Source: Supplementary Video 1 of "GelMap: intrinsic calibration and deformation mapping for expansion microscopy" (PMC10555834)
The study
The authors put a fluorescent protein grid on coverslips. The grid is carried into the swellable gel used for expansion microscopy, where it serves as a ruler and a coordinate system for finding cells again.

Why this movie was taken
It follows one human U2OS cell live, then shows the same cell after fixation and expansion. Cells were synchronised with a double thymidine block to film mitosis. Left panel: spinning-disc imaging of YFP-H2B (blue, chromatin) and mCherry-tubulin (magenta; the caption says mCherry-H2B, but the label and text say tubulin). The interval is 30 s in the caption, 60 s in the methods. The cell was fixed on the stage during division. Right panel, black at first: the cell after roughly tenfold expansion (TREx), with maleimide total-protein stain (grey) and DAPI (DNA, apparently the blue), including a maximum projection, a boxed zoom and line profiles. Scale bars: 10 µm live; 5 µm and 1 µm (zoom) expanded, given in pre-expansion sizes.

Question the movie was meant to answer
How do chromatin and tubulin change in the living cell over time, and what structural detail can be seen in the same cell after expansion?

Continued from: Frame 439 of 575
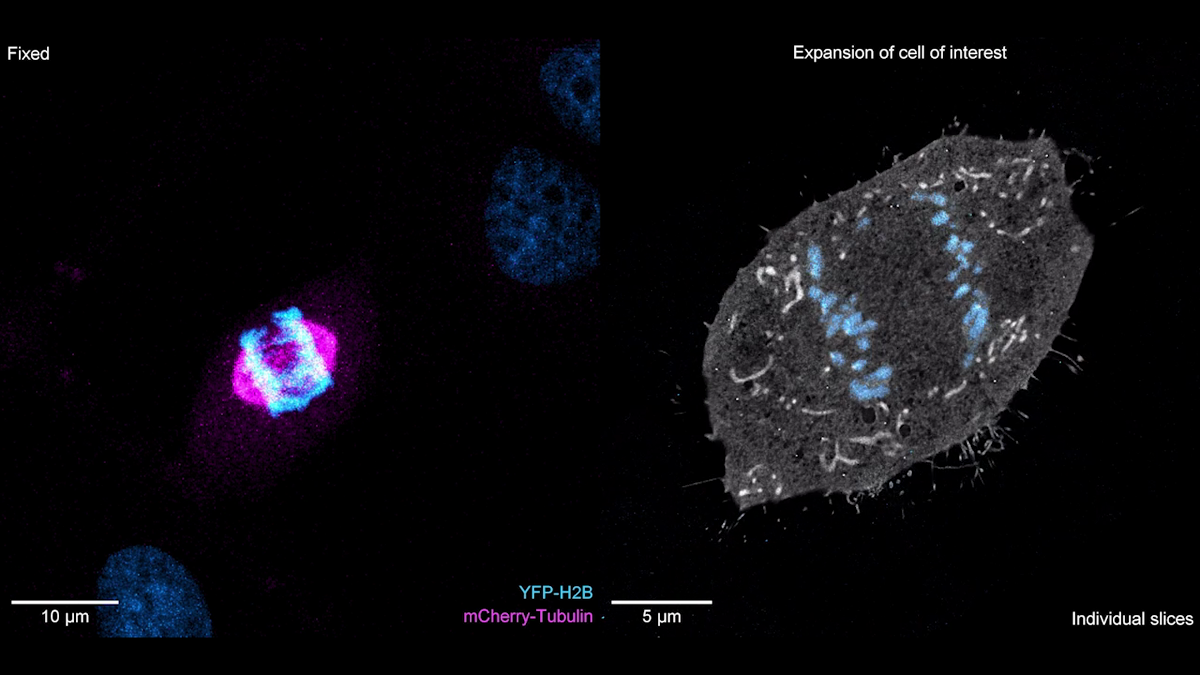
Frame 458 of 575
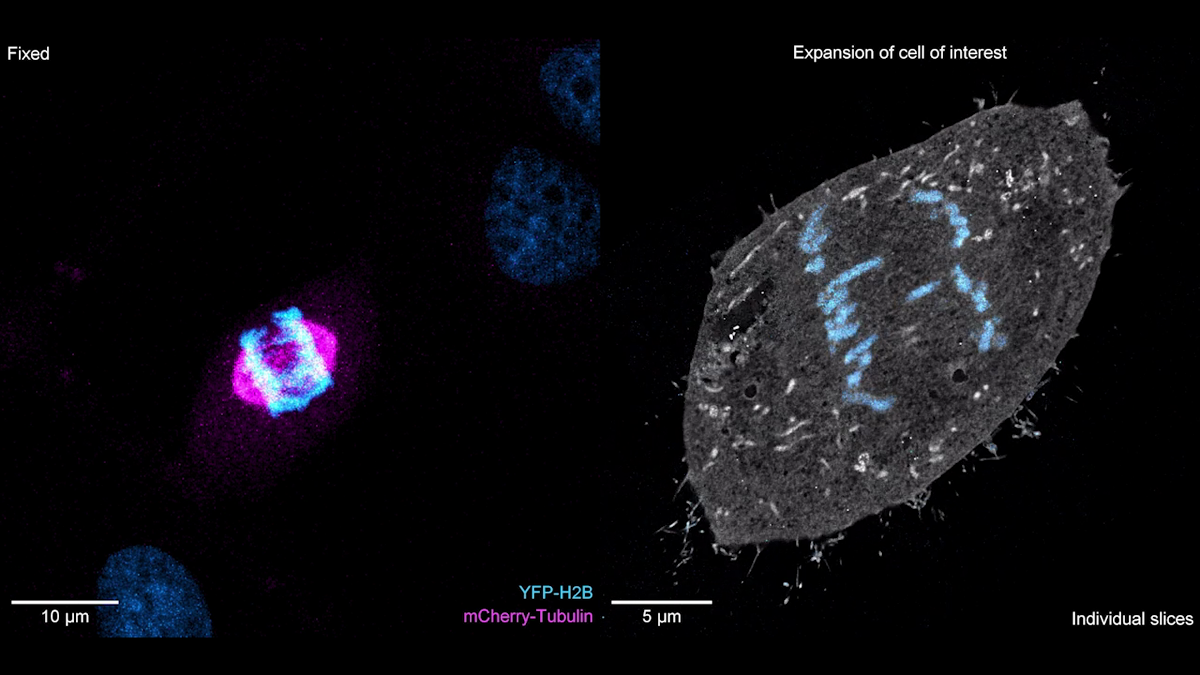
The preserved cell still does not change, and its slices only return through depths already shown, so nothing biological is new. They end at the level where trailing arms are clearest. From the set nearer the dark, protein-poor vacuole, DAPI-marked arms 2 to 3 µm long point into the gap. In intermediate slices one of them curves to within about 1.5 µm of an arm from the opposite set. That approach is at the edge that looked open in the live image, so it does not explain the bridging at the closed edge, where these slices show only a hook of DNA from one set. Paired parallel rods in the other set could be two arms of one chromatid, folded where its kinetochore is pulled, or neighbouring chromosomes.

The short DNA rod again lies in the gap, aligned with the spindle axis and toward the farther set, as a trailing arm would. Faint DNA-free streaks near it also run along that axis and could be midzone microtubule bundles.

Mitochondria remain peripheral, some lying along the cortex. Dark round voids may be lipid droplets or vesicles, and bright granule clusters perhaps lysosomes. There is still no furrow.

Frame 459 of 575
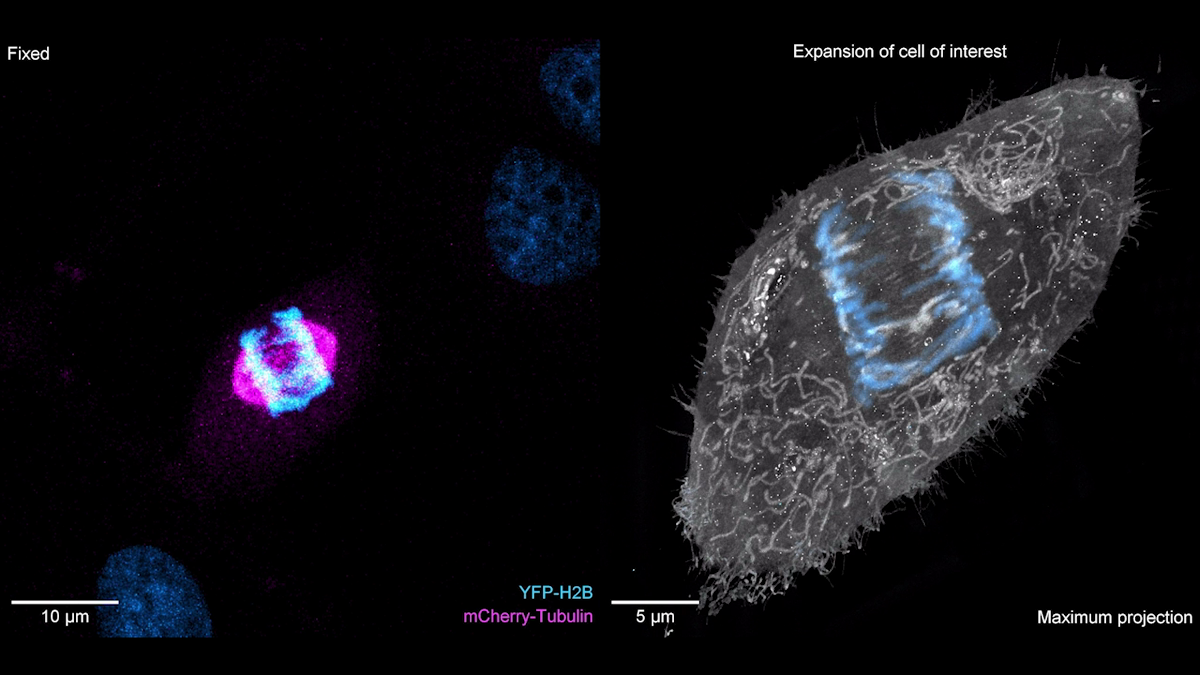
The preserved cell does not change, but collapsing its depth into one projection, which covers more than the slices just shown, reveals that its mitochondria are still mostly long tubules at early anaphase. Many curve for 3 to 5 µm and a few seem to branch, though crossings can mimic branches. So mitotic fission has probably been only partial here, and the short rods in single slices were mainly cut tubules, as suspected. A dense tangle sits beside the outer end of one chromatid set, while the regions toward the spindle poles hold far fewer, consistent with exclusion by the spindle. Scattering the rest through the cytoplasm would help both daughters inherit some.

DAPI-marked arms from both sets converge along one edge, the same edge that H2B closed in the live image; because depth is lost, overlapping arms and a true bridge look alike. The rod that seemed isolated in the gap now lies at the end of a DNA strand about 3 µm long reaching back to the farther set, which favours a trailing arm. A bright, largely DNA-free strand also crosses the gap. It could be a mitochondrion above or below the spindle, or a midzone bundle, so exclusion may not be absolute. Fine protrusions, probably filopodia and retraction fibres, fringe the cell, and no furrow is apparent.

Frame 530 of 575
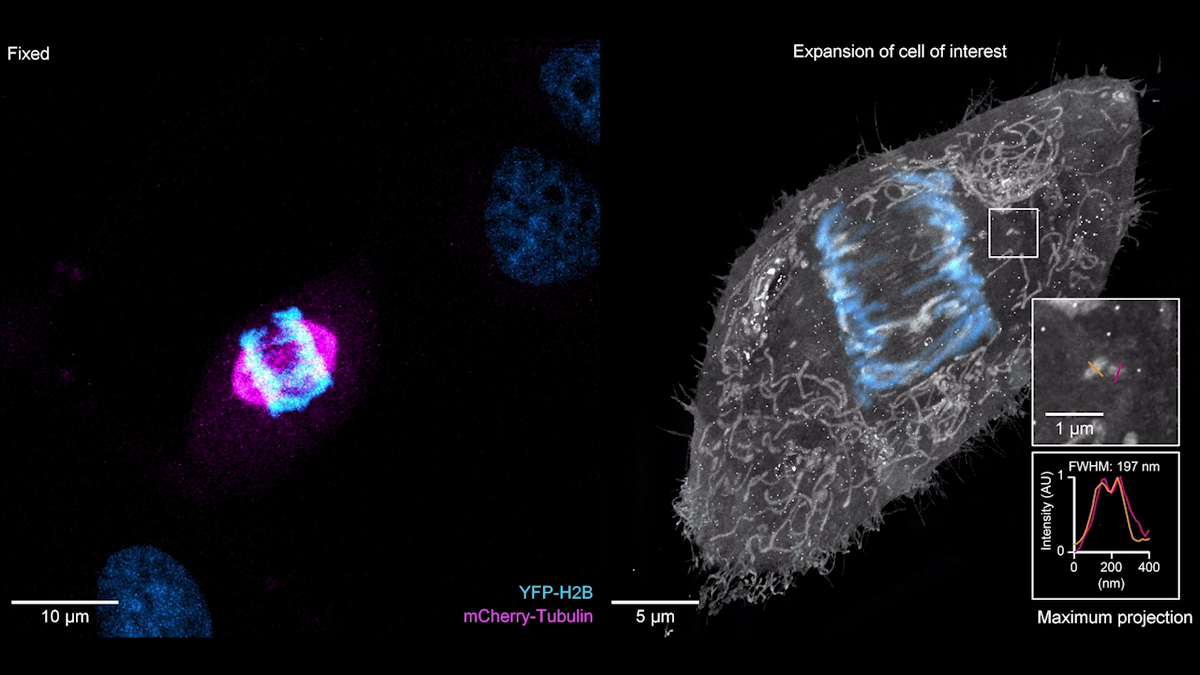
The preserved cell does not change, but its total protein now shows what probably organises one spindle pole: a pair of centrioles. Two short, protein-dense rods lie roughly 3 µm behind one chromatid set, on the spindle axis where the tubulin pole sits in the live image. One is about 0.5 µm long, the other shorter, and they meet at an angle of perhaps 60° in projection. This fits a mother centriole with its near-perpendicular daughter, though no centriole marker confirms it. The stated width of 197 nm is close to the roughly 190 nm measured for tubulin-labelled centrioles by another expansion method (PMC13235643). Profiles across both rods have two peaks, which suggests the hollow core of a microtubule-walled barrel. The peaks are only about 85 nm apart, though, and the dip between them is shallow, so opposite walls are not cleanly resolved.

In other human cells, PLK1 and separase help release the daughter from its mother in telophase or G1 (PMC4191886). The two still lie together here, consistent with early anaphase, although proximity alone cannot show whether they remain engaged. The pericentriolar material that nucleates spindle microtubules is not distinct in this stain.

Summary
This human U2OS cell condensed its duplicated DNA, built a bipolar microtubule spindle and began separating sister chromatids before fixation. At 00:30 it was in prophase: H2B-marked chromatin was thread-like and tubulin was concentrated at two centrosomes about 10 µm apart. They moved to 12 µm apart, then closed to about 7 µm after the nuclear envelope probably broke down between 5 and 7 minutes, when the chromatin lost its oval outline and tubulin entered among the chromosomes. By 14:30 chromosomes surrounded the spindle. They formed a ragged plate by 29:00 and a compact one by 38:30, as expected when kinetochores attach to opposite poles and the spindle checkpoint is satisfied. Anaphase began at about 39:30 to 40:00, so cohesin had presumably been cut by then. The two sets parted at about 1.3 µm per minute while the spindle lengthened from about 8.5 to 11 µm. Fixative was marked from 43:00, and the sets stayed 5.1 µm apart from that moment. Expansion then showed this early anaphase state in detail: trailing chromosome arms, mitochondria largely excluded from the spindle, surface protrusions and a probable centriole pair.

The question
The movie answers it partly. The live changes are clear: chromatin goes from prophase threads (frame 77) to a plate (134) and two separating sets (191, 196), while tubulin goes from two centrosomal foci plus a diffuse pool to a spindle with sharp poles. The grid views (201–322) convincingly identify the same cell. Expansion clearly resolves chromosome arms, mitochondrial tubules and surface protrusions (382–459), although the slices are one short stack shown repeatedly. Frame 530 shows probable centrioles, 197 nm wide, whose two-peaked profiles hint at a hollow core without cleanly resolving the walls. Spindle microtubules are not specifically labelled after expansion, so tubulin's fine structure remains unanswered. Scale is only approximate between views: set spacing is about a fifth larger after expansion than live, and the grid views read about 1.5 times larger than live. Late anaphase and cytokinesis were not filmed in this cell, and only one cell was followed.

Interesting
Mitochondria remain long tubules in early anaphase, with a dense tangle beside one end of a chromatid set. Mitotic fission may be partial and inheritance uneven. I am fairly sure of the tubules, but unsure about inheritance. Live mitochondrial imaging to cytokinesis, with Drp1 phosphorylation blocked, and measurement of each daughter's share would test this.

A short DNA rod lies between the sets through many successive slices. In the projection it sits at the end of a strand about 3 µm long from the farther set, so it is probably a trailing arm, but overlap could mimic this and it could be a lagging chromatid whose kinetochore is attached to both poles. My confidence in a trailing arm is moderate. CENP-A and microtubule staining after expansion would show whether it carries a kinetochore and how that is attached.

The cell never rounds fully: it is tapered in prophase and still elongated in early anaphase. The shape is clear, but the cause is not; retained adhesions or weak cortical tension could explain it, and flatness might slow chromosome capture. Imaging paxillin, actin and mitotic timing on adhesive micropatterns of different shapes would test these ideas.

